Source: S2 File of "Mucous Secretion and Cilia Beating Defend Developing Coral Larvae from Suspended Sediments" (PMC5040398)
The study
The authors expose embryos and larvae of reef corals (Acropora millepora, A. tenuis, Pocillopora acuta) to fine siliciclastic or carbonate marine sediments (modal grain size below 10 µm) kept in suspension in rotating chambers, then score survival and metamorphosis and examine the animals by optical and electron microscopy. In this paper 'larva' means the ciliated, motile planktonic stage, older than about 36 h.

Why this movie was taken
It is a close optical view of one live A. millepora larva in seawater with sediment grains, to go with the exposure tests. The image looks like plain transmitted light with no fluorescent marker; it is a single panel. The large dark body is taken to be the larva and the small particles around it sediment grains; neither is labelled, and the large dark area at lower right is not identified. Larval age, sediment type and concentration, frame interval and scale are not stated for this clip.

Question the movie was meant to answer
How do a larva and the particles around it behave when they meet?

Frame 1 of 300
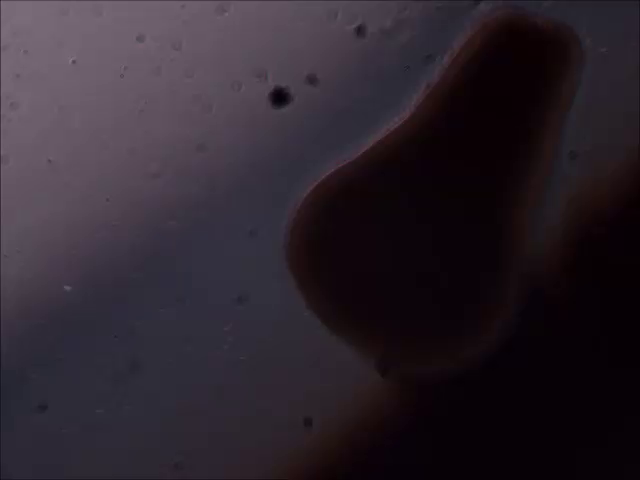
The main body is a coral planula: a two-layered animal with an outer ectoderm bearing cilia and mucus-secreting gland cells, wrapped around an inner mass rich in maternal lipid. In transmitted light that thick, lipid-loaded interior probably blocks most of the light, leaving only the thinner ectodermal margin translucent. The larva is pear-shaped, with one broad and one tapered end; in Acropora planulae the broad end is usually aboral and leads in swimming, while the mouth forms at the narrower end, but no mouth is visible here to confirm this.

In other work, each ectodermal cell carries a cilium, and coordinated beating propels the larva and drives water along its surface. The same flow could bring grains into contact or sweep them away, and mucus could trap them for shedding. The movie tests which of these happens.

At this moment the larva has a smooth, intact outline with no obvious sediment coat. A faint fringe along its flank toward the tapered end is consistent with cilia. Grains of different sizes lie in the surrounding water, some drawn out into short streaks that suggest motion during the exposure. One dark grain sits at the margin of the broad end; whether it is attached or merely overlaps in projection, one frame cannot tell.

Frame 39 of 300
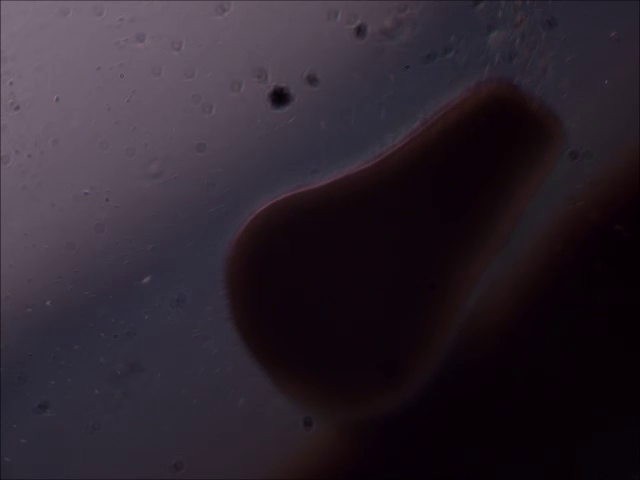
The larva is swimming, broad end first, and turning by about 15° as it goes. It advances nearly a fifth of its body length, picking up speed, while dark grains nearby hold their positions and probably rest on the glass, so this is not stage movement. The broad end leading fits the aboral-first swimming of *Acropora* planulae, whose aboral pole is often the wider one [PMC13245902]. The ectodermal cilia are the likely motor: a fine fringe now shows around the broad end, though individual beats cannot be resolved.

The larva also stirs the water well beyond its cilia. Fine grains beside the broad shoulder run toward the tapered end, while those farther out, a few tenths of a body length from the flank, drift back the other way, so the water there circulates in a broad eddy. Ciliary flow confined by the chamber would produce this; grains can be carried past the animal without touching it.

Small grains become streaked and crowded just behind the tapered end, as expected if cilia sweep particles into the wake. Some may be held in shed mucus, but no strand is clear.

The dark grain at the broad margin stayed put while the larva slid across it, and a second was overrun without being pushed along; both probably lie at a different depth. No sediment coat has built up.

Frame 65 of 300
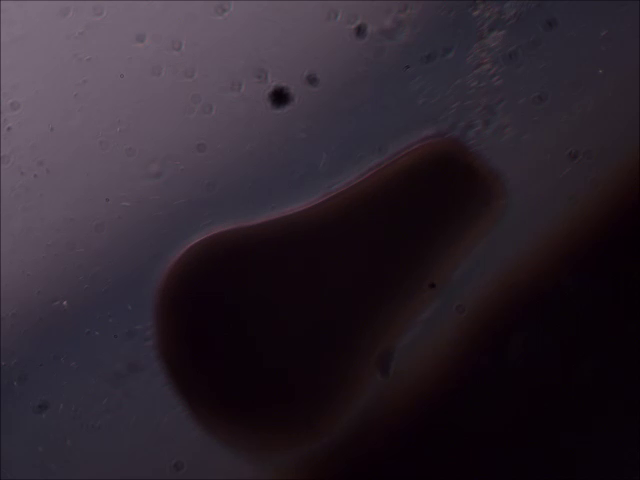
The larva keeps swimming broad end first and is gaining speed, covering about another fifth of its body length in fewer frames than before. Its ciliary flow now shows more clearly: a bright grain ahead of the broad end appears to drift toward the larva, then speeds up and streaks around the shoulder without sticking. This is what cilia beating toward the tapered end should produce, drawing water in at the front and sweeping it along the ectoderm.

Behind the tapered end, the crowded grains now form a longer, tighter trail that shifts with the larva while nearby resting grains stay still. That strengthens the case for mucus secreted by ectodermal gland cells binding the grains into a towed string, but the converging wake alone could also line them up, and no strand is visible.

Two grains re-emerge in place along the trailing flank, so the larva passed over or under them without picking them up. Its visible outline remains free of a sediment coat.

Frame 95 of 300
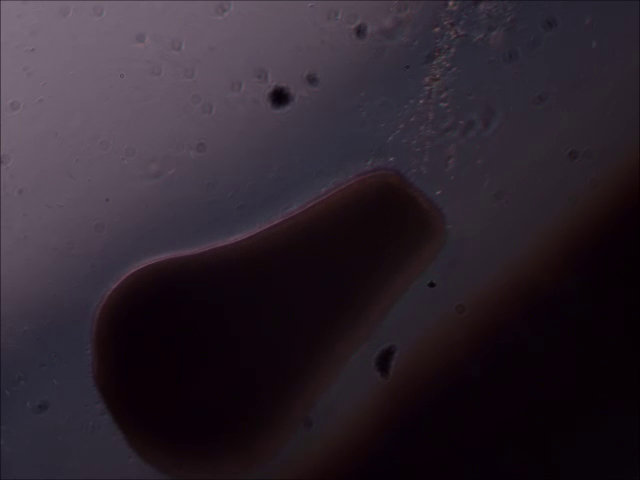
The larva keeps moving broad end first and covers a little under a fifth of a body length in 30 frames, but it is now braking: it holds its top speed only into the first half, and over the second half it advances at little more than half that rate. The body keeps its pear shape, with no visible recoil or contraction as it passes grains. Streaks still run around the leading shoulder, and grains farther out still drift back toward the leading end, so the cilia are probably still driving the circulation.

Behind the tapered end, loose streaked grains gather into a denser, sharper string that splays toward the larva. The string shifts in the direction of swimming, roughly two-thirds as far as the animal, while resting grains beside it do not move. Grains simply dropped in still water should stay behind, so either mucus tows them or the water behind the larva follows it. Loose grains around the string drift the same way, so the following water is enough to explain the shift for now; no thread is resolved.

Two grains along the trailing flank are now fully uncovered where they lay, and a third is emerging, showing that the larva slid past without collecting them.

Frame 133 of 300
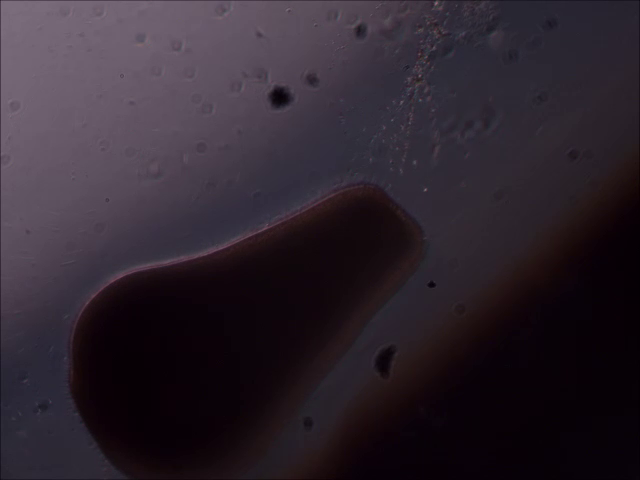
The larva has slowed to a glide, advancing about 7% of a body length in 38 frames, nearly two-thirds of it in the first half. Its cilia have probably not weakened to match. Grains still streak past the leading shoulder, and one fine grain can be followed along the upper side toward the tapered end, then curling outward, around the eddy. The return drift farther out is at least as fast as when the larva swam several times faster. Behind the tapered end, on the side facing the dark mass, loose grains now stream away rearward. An animal that pumps water but hardly advances is probably being held back, by a nearby surface or a towed load, though a change in how beating is coordinated remains possible.

The grain string slows with the larva and stays close behind the tapered end. Toward the body it separates into beaded lines, as expected if fine mucus threads carry the grains, and these lines keep shifting with the larva while nearby loose grains go the other way. That makes towing more likely, though no thread is resolved.

The flank toward the tapered end looks slightly rougher, perhaps from cilia coming into focus or fine particles in transit, but no coat forms. The third grain on the trailing flank is now uncovered, left where it lay.

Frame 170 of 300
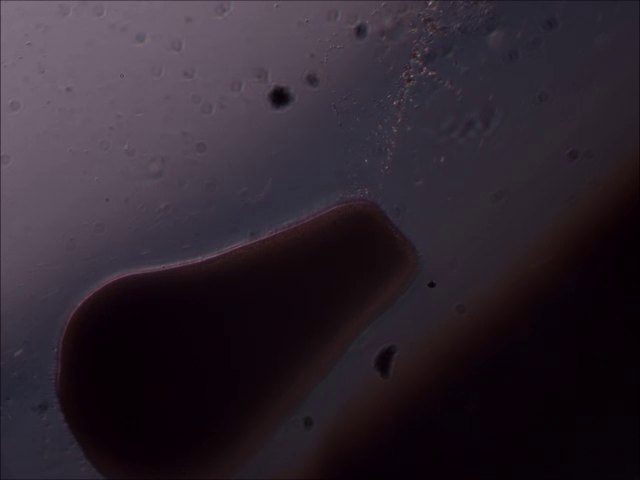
The larva is still creeping broad end first, advancing only about 4% of a body length while its tapered end swings slightly. Its ectodermal cilia evidently keep working: fine grains streak parallel to the upper flank, and specks appear and vanish along its margin without accumulating. One tiny speck at the flank holds its place as the ectoderm slides by, so it is probably not attached.

The clearest event is in the trail. A beaded line that hung toward the tapered end is swept outward and rearward, pivoting by about 50° around the coarse clump while its grains stay in line. Loose grains would scatter in the stream running off the tapered end; a line that swings as one piece is best explained by sticky mucus joining the grains, free at one end and held at the other. The thread itself is not resolved.

The main string stays the same length as its clump follows about half as far as the larva. The body draws ahead of the string's near end, so a gap opens there, while a small new group of grains collects against the tapered end. This does not look like stretching; the old string is lagging, and new material may be starting at the body.

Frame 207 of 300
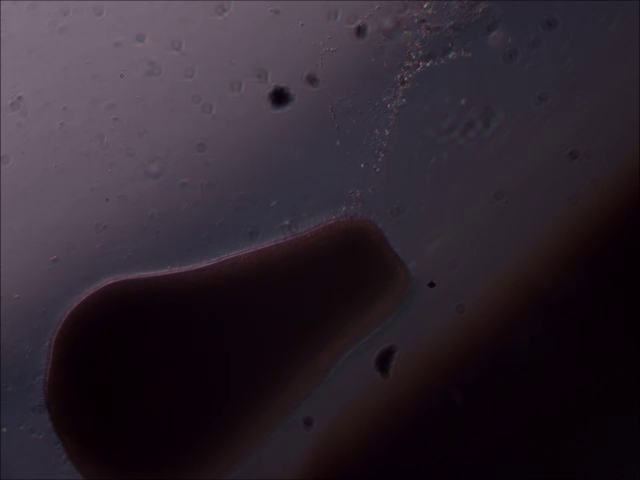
The larva has almost stalled, advancing only about 3–4% of a body length and turning by a few degrees, so its tapered end swings sideways. The ectodermal cilia are probably still beating: fine specks change along the flank, grains farther out keep drifting back around the eddy, and others stream rearward off the tapered end. Pumping with so little progress fits an animal held back by a surface or by its trail; uneven beating between flanks could add the turn.

The group of grains against the tapered end grows outward into a short beaded column that stays on the body as it swings. The older string beyond it shifts a little less than the larva, more at its near end than at its clump, but its length does not change. The sparse stretch between column and string neither widens nor fills. So the mucus, if that is what binds the grains, is not being stretched; growth is at the body end, as if material were being paid out there. Ciliary flow could still gather the new grains, and no thread is resolved.

The side branch keeps swinging rearward as one beaded line, by about another 40°, past the resting grains.

A small cluster now sits at the upper flank; whether it is caught or passing is unclear. The ectoderm elsewhere shows no coat, and another resting grain is left behind as the flank withdraws.

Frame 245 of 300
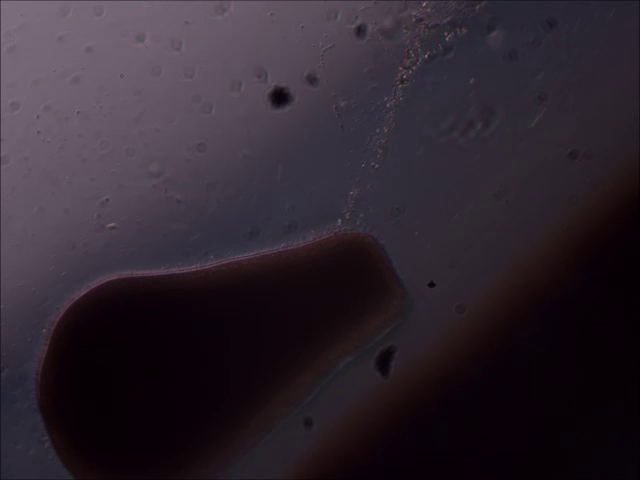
The larva is still almost stalled, advancing only about 2% of a body length broad end first and turning about 3°. The water does not stall with it: long streaks leave the tapered end rearward alongside the unidentified dark mass, and grains well off the upper flank keep circulating, so the cilia are probably pumping against something that holds the animal. The dark mass could be another ciliated larva adding to this stream, but this larva's own wake would suffice.

The string now stops moving with the larva and slips very slightly rearward, along its own length, as rearward flow pulling on it would do. Its older part keeps its length, and the sparse stretch near its lower end remains. At the same time the beaded column at the tapered end lengthens, with fresh grains at its foot, so the string as a whole grows from the body end. Ectodermal cilia may be sweeping grains along the flank, where bright specks come and go, into mucus being paid out there. Converging ciliary flow could also supply the grains, and no thread is resolved.

The small cluster at the upper flank now looks mostly like a blurred resting grain, which stayed put as the ectoderm withdrew, so it was probably not caught. A few specks sit in the ciliary layer, but no coat builds up.

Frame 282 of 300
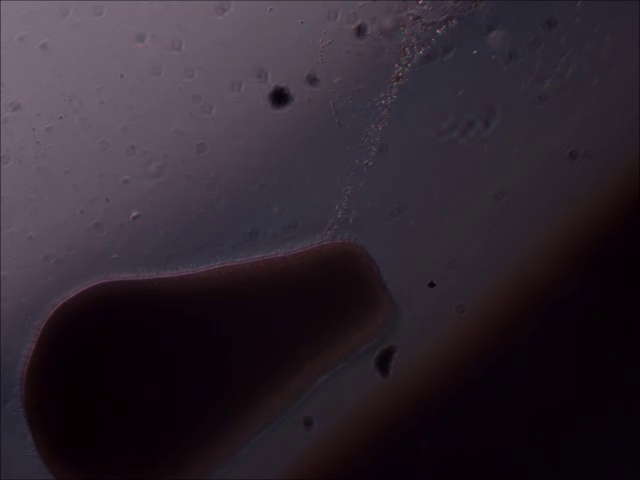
The larva is picking up again, advancing broad end first by about 4% of a body length, mostly in the second half of the interval, while its tapered end continues to swing. Its cilia were probably pumping throughout. A bright grain off the upper flank drifts toward the tapered end and outward, slowing as it goes; closer in, grains pass faster, and farther out they move the opposite way. The grain therefore lies near the centre of the eddy that the larva drives, and this circulation has not weakened during the stall, so restraint explains the stall better than stopped cilia.

The string starts forward again as the larva does. The older part, clump included, moves a third to a half as far as the animal without changing length, and the string keeps meeting the same part of the tapered end while its body end grows. This fits mucus that drags behind the larva and is paid out as grains join it, better than mucus being stretched; a fixed point where ciliary currents leave the body could add grains there too. No thread is resolved.

On the trailing side, the ciliary fringe now runs close against the large dark resting grain. The grain is not moved and the larva shows no recoil, so contact is uncertain. Specks at the leading shoulder do not accumulate, and the visible ectoderm remains uncoated.

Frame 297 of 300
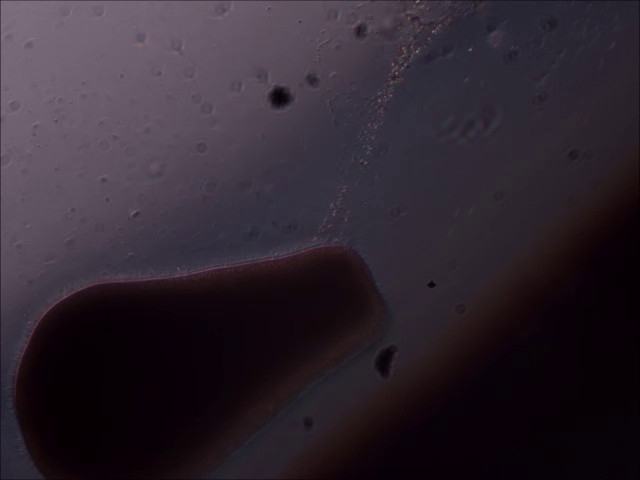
The larva keeps the pace it had just regained, gliding steadily broad end first by about 2% of a body length in this shorter interval. The tapered end now follows about as far, so this is forward travel with almost no turning. The ectodermal cilia are still moving water: a small grain just off the upper flank continues drifting toward the tapered end and slightly outward, while a brighter grain farther out barely moves, as expected near the still centre of the eddy. The ciliary fringe shows clearly around the leading shoulder.

The whole string now travels with the larva: its near end about 60% as far, its middle, clump and side branch about half as far, past dark grains that stay put. The distances between its parts do not change, so it moves as one connected piece while the body draws ahead of it. Together with its foot staying at the same part of the tapered end, this strengthens the case for a cohesive mucus strand trailed and lengthened from the body, though shared flow could contribute and no thread is resolved.

One speck lingers in the flank's ciliary layer, possibly caught. The fringe on the trailing side still lies against the large resting grain, which does not move. The visible ectoderm remains uncoated.

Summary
A coral planula swims with ectodermal cilia that drive water from its leading end to its trailing end; ectodermal glands can add sticky mucus. The larva travelled broad end first throughout, probably aboral-first. It accelerated to a peak at about frames 50–80, braked from then on, crept from about 115 and was slowest around 226–245, then glided forward again by 282–297. It turned by about 33° in all, nearly half of it before frame 39. Resting grains stayed still, so this was real locomotion.

Fine grains showed that the larva stirs the water widely: they ran rearward along the flank, curled outward and drifted back in an eddy beside the body. The return flow stayed much the same while the larva's speed fell more than tenfold, and from about 95 grains streamed rearward off the tapered end. The cilia therefore probably kept pumping while something held the animal back.

Grains gathered behind the tapered end by frame 39 and formed a beaded string by 95–133. A side branch then swung rearward as one line (133–245). From about 170 the older string kept its length, while new beads were added at the body, taking the whole from about a third to half a body length by 297. Cohesive mucus paid out from the body explains this best, though no thread was resolved. The visible ectoderm stayed uncoated.

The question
The movie answers partly. Fine particles that meet the larva are mostly swept rearward by what is probably ciliary flow, without sticking, and many circulate past it without touching. Others gather in a string at the tapered end (133–297), probably bound in mucus; the paper's companion clip shows a larva in a mucous cocoon with a granular coat, so mucus in this species can plausibly hold grains. A few specks linger in the ciliary layer late on. Larger resting grains are passed over, under or alongside and left in place, so they may never have touched the larva. The larva shows no recoil or contraction on meeting grains. The slowing cannot be tied to sediment. Still unproven are mucus itself, true contact with the surface, and any cost to the larva. The hidden faces of this single animal could carry grains.

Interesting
1. The string keeps meeting the same part of the tapered end and grows there (170–297) without its older part stretching. Mucus may leave at a fixed site, perhaps near the mouth, or ciliary currents may converge there. I am fairly sure of the position and the growth, unsure of the cause. Lectin staining of mucus and gland cells, with tracer beads around live larvae, would separate these.

2. The eddy and rearward stream persist while the larva almost stalls (133–282). Pumping and forward travel are partly uncoupled, probably by restraint from the glass or the trail, or less likely by uneven beating. I am fairly sure of the flow, unsure of the restraint. High-speed imaging of cilia and flow before and after cutting the string, in a deeper chamber, would test this.

3. The flank is deeply concave at frame 1 but nearly straight by 297. The larva may be changing shape, or rolling to show another profile. I am sure the outline changed, unsure why. Two-angle imaging with a surface mark would tell, and muscle relaxant could test for contraction.

